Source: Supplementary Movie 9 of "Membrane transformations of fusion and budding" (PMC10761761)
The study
The authors review live super-resolution imaging of membrane shape during exocytosis and endocytosis, mainly in bovine adrenal chromaffin cells in primary culture. Cells are typically stimulated with a 1-s depolarization through a whole-cell patch pipette.

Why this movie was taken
It belongs to the set on plasma membrane shape in endocytosis. Green is PHG, the PH domain of phospholipase C delta fused to mNeonGreen or EGFP (which one is not stated for this movie). It binds PtdIns(4,5)P2 and so labels the cytosol-facing leaflet of the plasma membrane. No bath dye channel is shown. Single panel: a STED XZ (vertical) section at the cell bottom, with cytoplasm above the membrane and a thin layer of bath solution and the coverslip below it (not visible). Frame width 1.7 µm; resolution about 60-80 nm, so narrower gaps are not resolved. Played at real time; no clock is printed and the frame interval is not given for this movie (26-300 ms in these experiments generally).

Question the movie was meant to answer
Does the shape of the plasma membrane change during the recording, and if so, how and how fast?

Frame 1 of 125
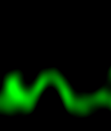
The basal plasma membrane of this chromaffin cell is already bent inward before we see any change. PHG, bound to PtdIns(4,5)P2 on the cytosolic leaflet, traces a continuous sheet that rises into the cytoplasm as a Λ-shaped pit roughly 0.45 µm tall and 0.6 µm across its base, with bath solution beneath it. Its mouth is wide open, with no neck, so it is still part of the cell surface.

Chromaffin cells release catecholamines by fusing dense-core vesicles with this membrane, then recover membrane by endocytosis. In the authors' other work, flat membrane is pulled into a Λ, the base narrows to make an Ω, and the neck is cut to free a vesicle; actin-based pulling and dynamin supply force for these steps. Fusion can also leave Ω profiles that later close or flatten, so a single shape does not reveal its origin.

Beside the pit, a brighter PHG-rich stub projects inward without a visible lumen. It is probably a fold or invagination too narrow to resolve, though locally concentrated PtdIns(4,5)P2 could add to its signal. The recording now tests whether the Λ deepens, closes, flattens or simply persists; neither stimulation nor movement can be judged from one frame.

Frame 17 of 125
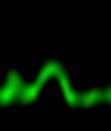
The pit persists as an open Λ, with little sign that it is advancing toward closure. Its tip moves about 0.12 µm further into the cytoplasm, but the membrane at its feet rises by nearly as much, so most of this movement is a shift of the whole basal sheet. That could be the cell bottom lifting slightly or focal drift, and should not be read as deepening. The tip does lead early, by a few tens of nanometres, before the base catches up. The tip also becomes rounder and the flanks somewhat steeper, which might reflect weak inward pulling, but these changes are near the resolution limit. No neck forms, so there is no Λ-to-Ω transition.

The neighbouring PHG-rich stub fades and thins, leaving brighter spots at its foot and at the pit's shoulder. The unresolved fold is probably loosening or leaving the optical section. Because these spots fluctuate between frames, they are weak evidence for PtdIns(4,5)P2 clustering.

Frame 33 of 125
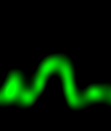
The pit is now growing into the cytoplasm, this time without its base following. Its tip advances roughly 0.09 µm while the feet stay nearly level, so whole-sheet drift, which explained most of the earlier motion, does not account for this. Growth is uneven: the crown alternates between pointed and flattened at first, then broadens and rises, with the largest step around frames 25-28.

The Λ becomes a wider dome with one nearly vertical flank, but its mouth stays about 0.5 µm wide. It has enlarged without the base narrowing needed for an Ω. PHG stays continuous along the longer contour, so membrane is probably being drawn in from the surrounding sheet. Actin-based pulling could do this, though neither actin nor force is visible, and a sideways shift of the pit through the section could contribute.

The neighbouring stub brightens strongly again, so its earlier fading was probably fluctuation rather than lasting loosening.

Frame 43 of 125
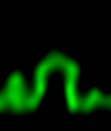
The pit is remodelling from a Λ toward a parallel-sided shape, the kind of intermediate expected if it is heading for an Ω, though it is not one yet. The upper pit widens from about 0.33 to 0.48 µm between membrane midlines, while the base narrows from roughly 0.7 to 0.6 µm. The flank toward the small neighbouring bump bends outward early, reverses partly, then keeps a slight waist. The opposite flank becomes vertical only at the end, when the crown also rises.

The pit is deeper by about 0.1 µm, but much of this comes from its feet and the surrounding sheet sinking while the crown holds its height. Inward pull on the crown, with membrane drawn in from the sides, could explain this; the movie shows no force-generating protein. The PHG signal thins over the crown, perhaps because membrane there is leaving the section rather than losing PtdIns(4,5)P2.

The mouth remains about 0.45-0.5 µm wide, so the lumen still opens freely to the bath.

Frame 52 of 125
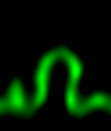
The pit deepens further and takes its first step from a parallel-sided profile toward an Ω, although its mouth stays wide. The feet and surrounding membrane sink first; the crown then climbs into the cytoplasm, mostly after frame 47, gaining roughly 0.12 µm. Because crown and feet move in opposite directions, whole-sheet drift cannot explain the growth.

The flank on the stub side slants again, then straightens and turns slightly inward low down, while the opposite flank regains a clearer waist. By the end the pit is about 0.53 µm across its belly and 0.44 µm at the waist, between membrane midlines. That modest difference arises mainly from a bulging belly and a steeper lower flank, not from a tight neck.

Inward pulling on the crown probably drives the lengthening, with actin a likely source. Dynamin constricts pit bases in the authors' other work, but this slight waist is not evidence that it is acting here. PHG remains continuous down both flanks, so the pit is still surface membrane.

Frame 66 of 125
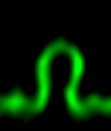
The pit now takes on a wide-necked Ω profile as it deepens from about 0.88 to 1.0 µm, in two steps. Until about frame 61 the feet and surrounding sheet sink by some 0.06 µm under a nearly still crown, which gives most of the gain. The crown then climbs about 0.08 µm, but the sheet rises part of the way with it, so only some of that climb is new depth. Meanwhile the stub-side flank joins in bending inward, giving a two-sided waist from about frame 57. Waist width dips to roughly 0.38-0.40 µm, then ends near 0.41 µm below a 0.54 µm belly, a change too small to call progressive constriction. The lumen still opens to the bath.

The apex sharpens to a point around frames 56-58 and again at 63-66. In the group's other work, short-lived spikes form at the tip of a growing Λ where F-actin filaments attach, and dynamin helps in that pull (PMC9237132). A similar local pull is probable here, though neither protein is seen. The waist could come from dynamin constriction or simply membrane bending under that pull. PHG fades at the crown around frame 57 and later partly returns, so this was not lasting PtdIns(4,5)P2 loss.

The neighbouring stub shortens by over 0.1 µm. It may be flattening and freeing membrane for the pit, although leaving the section would look similar.

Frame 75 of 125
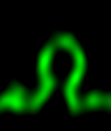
The pit is now forming a distinct neck, a clearer Λ-to-Ω transition than the slight waist before. Membrane at the waist moves together from about 0.41 to 0.36 µm between midlines, while the belly stays near 0.55 µm. The dark lumen between the walls shrinks from just under 0.2 to below 0.1 µm. The waist barely changes until frame 73, then narrows quickly. Most of the approach is by the stub-side flank, which has been bending inward while its foot splays outward, leaving a funnel-shaped mouth.

Such local constriction with an unchanged belly suggests an inward squeeze at the neck, probably involving dynamin, rather than the whole pit sliding out of section; dynamin itself is not visible. The faint signal appearing across the neck may be blur from its closely spaced walls, so closure is not established.

The crown rises less than 0.1 µm, largely along with the base, and depth holds near 1.0 µm, so the pit now constricts without deepening. A small spike stands on the apex around frames 71-73, so some local inward pull may continue while the neck narrows. The stub enlarges again, weakening the idea that its flattening fed membrane to the pit.

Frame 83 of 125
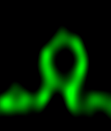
The pit becomes an Ω whose pore can no longer be resolved. PHG signal across the neck stays present from about frame 77 and strengthens from roughly a tenth to half of the flank brightness by frame 83, forming a floor under the lumen and a roof over the Λ-shaped cleft still facing the bath. The earlier suggestion that this bridge was mainly blur now looks incomplete: the flank midlines approach only slightly, to about 0.32 µm, so membrane in front of or behind the section may also be closing in.

Constriction at the neck, with dynamin a plausible driver, would explain this. It need not mean a seal. In the group's other recordings, an Ω whose pore falls below the roughly 60 nm limit can still let bath dye through, and only dimming of trapped dye tells it from a closed vesicle (PMC9237132). No dye is shown here, and both flanks still join the surface sheet.

The lumen shortens and rounds as its floor rises, while the belly stays near 0.55 µm. The crown gains little height, so constriction now dominates over pulling. The neighbouring stub lowers and separates into two brighter spots, without a clear link to the pit.

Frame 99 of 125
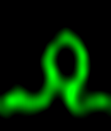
The Ω keeps working at its neck without separating from the surface. The walls draw together from about 0.32 µm, with a brief widening around frames 87-88, to 0.25 µm near frame 95, then relax to 0.28 µm. The PHG floor under the lumen persists in every frame and strengthens along with this narrowing, from about half to about three-quarters of the flank brightness, before easing slightly. A chance blur would not be expected to build up this way, although a pore too narrow to resolve may remain. Both flanks still run down to the basal sheet around a bath-facing cleft, so PHG shows no scission.

The pit stays about 1.05 µm deep and the belly narrows only slightly, from about 0.55 to 0.52 µm. Inward pulling may now be balanced by membrane tension and bending resistance, while the neck tightens and gives way. A dynamin collar could be doing this, but none is labelled.

One PHG-rich patch stays at the neck on the flank away from the stub throughout, while brightness elsewhere on the flanks shifts. The patch could be overlapping membrane at the bent neck or locally high PtdIns(4,5)P2; the movie cannot separate them. The stub's two spots soon rejoin into one bump, so its splitting was transient.

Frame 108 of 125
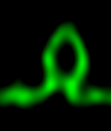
The Ω stays attached, with its pore still unresolved, while the surface membrane beneath it lifts toward the cytoplasm. The crown rises about 0.08 µm, mainly by frame 107, and the surrounding sheet rises just as much. This is therefore movement of the cell bottom or focal drift, not renewed inward pulling. The PHG floor still bridges the neck, dimming a little around frames 101-105 and then recovering, and it climbs with the lumen after frame 105.

Below the neck, the foot away from the stub rises furthest, by roughly 0.14 µm, leaving the bath-facing cleft shallower and more flared. The funnel below the neck is probably relaxing into the flat sheet, although a tilted section could contribute. The neck walls move no closer, staying near 0.28-0.31 µm, while the belly stays near 0.53 µm, so constriction has not advanced and no scission is seen.

By the end PHG is bright on both sides of the neck. The patch away from the stub has been there since the neck formed, so only the stub-side brightening is new, and it may be flicker like the stub's own splitting and rejoining.

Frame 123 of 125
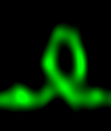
The Ω resumes constricting, and its neck ends as one band whose two walls can no longer be separated. The walls close from about 0.30 to 0.21 µm between midlines by frame 116, spring back to 0.25 µm by frame 118, then merge between frames 120 and 123. Over the same frames the PHG floor brightens until it matches or exceeds the flanks. Earlier frames showed only a dimmer bridge between two distinct walls, so the pause was not a final balance. The belly narrows much less, to about 0.49 µm, which favours squeezing at the neck, with dynamin a plausible driver. Clathrin is also needed for pore closure in these cells (PMC11166961), so it could contribute.

The crown sinks only slightly, along with the basal sheet, so renewed inward pulling is not evident. PHG is now strongest along a diagonal from the stub-side flank to the opposite foot. The links from the floor to the stub-side foot and to the opposite flank weaken. This could reflect asymmetric collapse or a neck twisting out of section, or just uneven PHG signal.

The profile still touches the surface membrane and shows no scission; a hidden pore or thin stalk could remain.

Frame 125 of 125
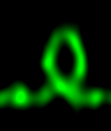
The Ω ends the recording with no resolvable pore but still touching the surface, and no scission occurs over these last frames. Its neck remains a single unresolved band, and belly width and crown height hold steady. The PHG link between the floor and the flank away from the stub recovers a little at frame 125, but it and the link to the stub-side foot remain the dimmest parts of the neck. The diagonal band is therefore still there: uneven signal explains part of it at most, and asymmetric collapse or twisting stays possible. PHG also shifts along the crown and thins in the sheet beside the stub, as it has before.

Overall, the membrane deepened from an open Λ and constricted to an Ω; its neck then tightened, relaxed and tightened again until its walls merged. That order fits a Λ-to-Ω transition ending with a pore below the resolution, probably with pulling by actin before dynamin-driven squeezing, though neither protein is seen. Deepening was gradual and constriction came in bursts; absolute speeds need the frame interval. Pore closure cannot be judged without bath dye.

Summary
Chromaffin cells recover membrane by endocytosis after fusing secretory vesicles. Here the basal plasma membrane, traced by PHG on its cytosolic leaflet, converts an existing open pit into an Ω whose pore can no longer be resolved. By frame 43 the Λ, about 0.45 µm deep, grows into a nearly parallel-sided pit of roughly 0.7 µm, partly as the surrounding sheet sinks. It then deepens to about 1 µm and gains a two-sided waist by frames 57-66. From frame 73 to 77 the neck narrows from about 0.40 to 0.34 µm while the belly stays wide, and a PHG floor bridges it. The neck tightens to 0.25 µm near frame 95, relaxes to about 0.3 µm by frame 108, then constricts again until its walls merge by frames 120-123. The profile still touches the surface at frame 125. The order suggests inward pulling, probably by actin with dynamin's help, followed by neck constriction, probably by dynamin, but neither protein is visible. The group's 26-300 ms intervals would put the whole sequence at about 3-37 s.

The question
Yes, the plasma membrane clearly changes shape, from an open Λ (frame 1) through a parallel-sided pit (frame 43) to a necked Ω (frame 75), then an Ω with no visible pore (frames 83-125). Depth roughly doubles while the feet stay attached, too large a change for whole-sheet drift. The movie answers "how" only partly. One vertical section shows no forces, misses membrane in front of or behind it, and without bath dye cannot show pore closure; in the group's work an Ω with a pore below about 60 nm can still pass dye (PMC9237132). Flat-to-Λ formation and scission are not seen. "How fast" is answered only in relative terms: deepening is gradual, whereas constriction comes in bursts, after frames 73, 88, 110 and 118, with partial relaxations between. In other cells Λ bases constrict at about 160 nm/s (PMC9237132). If this neck did the same, the recording would last roughly 5 s, but that rate is assumed, not measured here.

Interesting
First, the pit is far larger than a typical clathrin-coated vesicle of about 0.1 µm: its profile ends about 0.5 µm wide and its contour roughly doubles. That fits the uncoated budding of 0.2-1.5 µm vesicles described in these cells (PMC9237132). I am confident of the size, less so of the membrane source. Clathrin could still act at the neck, because pore closure of such pits needs it (PMC11166961). Labelled clathrin and dynamin with volumetric STED would show which arrives as the neck tightens.

Second, the floor forms while the neck walls are still more than 0.3 µm apart, and the neck tightens and relaxes before its walls merge. In the companion Ω-to-O recording (Supplementary Movie 10) a floor also spans well-separated walls, and it outshines the flanks as the lumen dye begins to fade. Here the floor reaches flank brightness only around frame 116 and exceeds it by frame 123, so the first bridging near frame 77 is probably not closure. The neck may be slit-like and narrow out of plane. My confidence is moderate for the pause, low for its cause. Bath dye, labelled dynamin and tension changes could separate these possibilities.

Third, PHG stays around the lumen to frame 125. This does not reveal the pore's state: in Supplementary Movie 10 PHG remains after the trapped dye has gone. In later work, depolarization makes synaptojanin convert PtdIns(4,5)P2 to PI4P before the pore closes, and the PI4P promotes dynamin-mediated closure (PMC12526769). No lasting fall in PHG is seen here, but neither stimulus time nor PI4P is shown. A PI4P probe with bath dye would test whether that switch accompanies the final narrowing.

